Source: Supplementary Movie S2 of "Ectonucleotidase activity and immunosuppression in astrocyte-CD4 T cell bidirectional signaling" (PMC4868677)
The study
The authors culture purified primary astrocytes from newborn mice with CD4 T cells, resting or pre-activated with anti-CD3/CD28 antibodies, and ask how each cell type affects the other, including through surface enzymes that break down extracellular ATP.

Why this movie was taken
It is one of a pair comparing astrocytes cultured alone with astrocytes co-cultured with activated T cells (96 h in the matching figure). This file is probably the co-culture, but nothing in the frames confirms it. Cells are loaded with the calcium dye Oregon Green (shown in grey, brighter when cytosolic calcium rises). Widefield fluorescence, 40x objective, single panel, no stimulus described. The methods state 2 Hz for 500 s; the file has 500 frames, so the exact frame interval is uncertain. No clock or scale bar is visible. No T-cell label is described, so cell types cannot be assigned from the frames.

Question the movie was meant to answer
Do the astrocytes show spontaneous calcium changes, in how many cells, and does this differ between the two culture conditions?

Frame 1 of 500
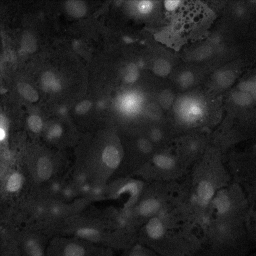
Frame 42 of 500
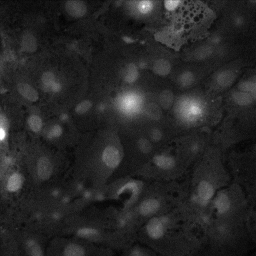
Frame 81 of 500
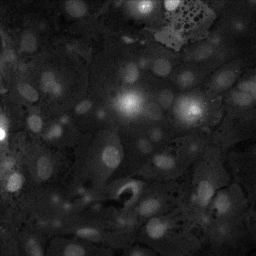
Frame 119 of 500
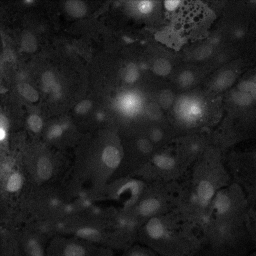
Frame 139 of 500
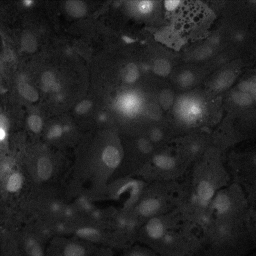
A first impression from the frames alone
Calcium firing is strongly loaded into the second half of the recording. By the note timings, the five stationary firing cells make one rise in the first 250 frames (near 85) and thirteen in the second 250 (near 259, 262, 283, 325, 348, 364, 387, 401, 432, 435, 437, 446, 450). The late events also last longer: the flat cell's fourth transient has a tail and second hump, and the touching-nuclei cell no longer recovers. No stimulus is described. Light exposure of dye-loaded cells is known to be able to stress cells and raise calcium, so part of the activity called spontaneous may be evoked by imaging. Slow ATP build-up, medium disturbance settling after mounting, or chance onset of a few oscillating cells are alternatives; events within one oscillating cell are not independent. If activity ramps with exposure, a count of active cells depends on when the recording starts.

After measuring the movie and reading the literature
Calcium firing comes late in one co-culture field
In one field of brain support cells, probably cultured with T cells, 16 of 19 calcium flashes in 7 cells came in the second half of the recording, but one field cannot tell a real build-up from one late burst, and the matching movie of support cells alone flashed evenly throughout.

First, what counts against the finding: if all cells of this field share their timing, the late loading could be chance (P=0.11), there is only one co-culture field, and the tests of cause (dark wait, lower light, ATP over time) cannot be run here.

Cultured astrocytes raise their calcium spontaneously, and the source study counts how many do so with and without activated T cells. The first reader saw that in this movie, probably the co-culture, firing is concentrated late. The pixels confirm it. The five named cells make one rise before frame 250 and thirteen after. Two further stationary bodies were missed, one firing early too; with them 16 of 19 events in 7 cells are late. A common detector that ignores tiles crossed by moving bodies agrees: 5 early, 24 late. First-half silence is not blindness, since an added 12% rise was found in 100/100 trials in four cells and 78/100 in the fifth.

How surprising this is depends on coupling. With independent cells P=0.0007. But six of seven cells peak within 25 frames of each other, so the field may behave as one unit. "Longer late events" is partly right: two cells lengthen, while the flat cell keeps its width and adds a hump. Intervals mostly shorten in three cells but lengthen in the left spindle.

The control weakens the light explanation. The other movie is astrocytes alone: three of its cells reproduce the peak times of Figure 7C. It is flat, 17 of 34 late by hand, 132 of 281 by detector. If light dose was equal, which is not stated, exposure alone is not enough. Light acting on a sensitised co-culture is untested; blue light is known to evoke delayed calcium rises in a Muller glial line.

Small blurred bodies slide one way over a fixed sheet, perhaps flow, settling or crawling T cells, but without a change of speed before firing. Contact is an unlikely trigger: most silent nuclei sampled were approached more closely than any firing cell, although two cells do fire as a body nears them.

The paper reports percentages of active cells, not timing. Its astro+T example has one late spike, which I could not find in this movie.

Seen: late, clustered firing in one field. Inferred: shared timing. Untested: cause. My leading reading, about 50%, is one late bout or chance. What remains useful is a counting caution for this field only: two of seven firing cells would be scored from the first half, all seven from the second.

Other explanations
1. Evoked by imaging light, about 18%. UNTESTED: light dose. FOR: Fluo-4-loaded Muller glia respond to 480 nm light, with fast transients after 2-3 min; frame 260-280 would be about 3 min if a frame is about 0.65 s (inferred from the Fig 7C scale bar; the Methods' 2 Hz would give 0.5 s and its 500 s would give 1 s). AGAINST: the astrocyte-alone movie is flat; equal light dose is assumed, not stated. Sensitivity specific to co-culture is not excluded.
2. Recovery after mounting, slow medium movement, slow ATP build-up, about 25%. FOR: 29 tracked small blurred bodies all move down the image over a fixed sheet; the paper finds the oscillations ATP-dependent. AGAINST: their speed does not step before firing (10.9, 9.2, 8.1, 7.5, 11.1 px per 100 frames). They may be T cells crawling rather than drifting; no ATP reading.
3. A nearby moving body triggers the cell, about 5%. FOR: the flat cell's later onsets and the last touching-nuclei onset fall when a body is close for that cell (ranks 0.16, 0.04, 0.06; 0=closest), but these bodies approach steadily, so this is confounded with time. AGAINST: the top two cells, the right spindle and late edge-cell events fire with bodies far away (ranks 0.75-0.96), and 11 of 13 chosen silent nuclei were approached to 16 px or less, closer than any firing cell (18-33 px). Distances are centre to centre.
4. Focus, drift, bleaching or flicker, about 2%. AGAINST: cell-shaped transients, flat control nuclei, detectable in the first half.

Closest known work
Nearest: PMC3209432 (opened). Muller glial line loaded with Fluo-4; 480 nm light evokes a slow calcium rise peaking at 3-4 min and fast transients after 2-3 min. Same: glia, green dye, blue light, delay of minutes. Differs: an immortalised opsin-expressing human line where most cells respond; here 7 cells fire and the paired culture shows no delay.
PMC4868677 (source, opened): same movies; fewer oscillating astrocytes with activated T cells, no time course of activity.
PMC5640625 (opened): mechanically started astrocyte calcium waves through gap junctions and ATP. Same: coordinated rises. Differs: explicit stimulus.
PMC4180921 (abstract only): 470 nm light on astrocytes, but with channelrhodopsin.
Left as new: only the late loading and clustering in this one field, cause unknown. Ten searches at most were possible; nine were run, so absence from print is weakly tested.

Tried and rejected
3D component detection was swamped by moving bodies. Hand-chosen ROIs were then cross-checked with one detector on both movies, same direction. The hand list for the other movie changed between calls: 39 events, 17 late (including one noisy cell and an extra peak) and 34 events, 17 late; a looser peak list gave 37 early, 31 late. All are flat. Early rise at (212,85) left out because a moving body crosses it. Very late slow rises at (194,10) and (214,230), still climbing near frame 500, not counted because moving bodies could not be excluded; counting them would add to the late side. My earlier statement that approach of bodies "does not predict which cell fires" was too broad when silent cells were untested; they are now tested. No match for the published astro+T spike.

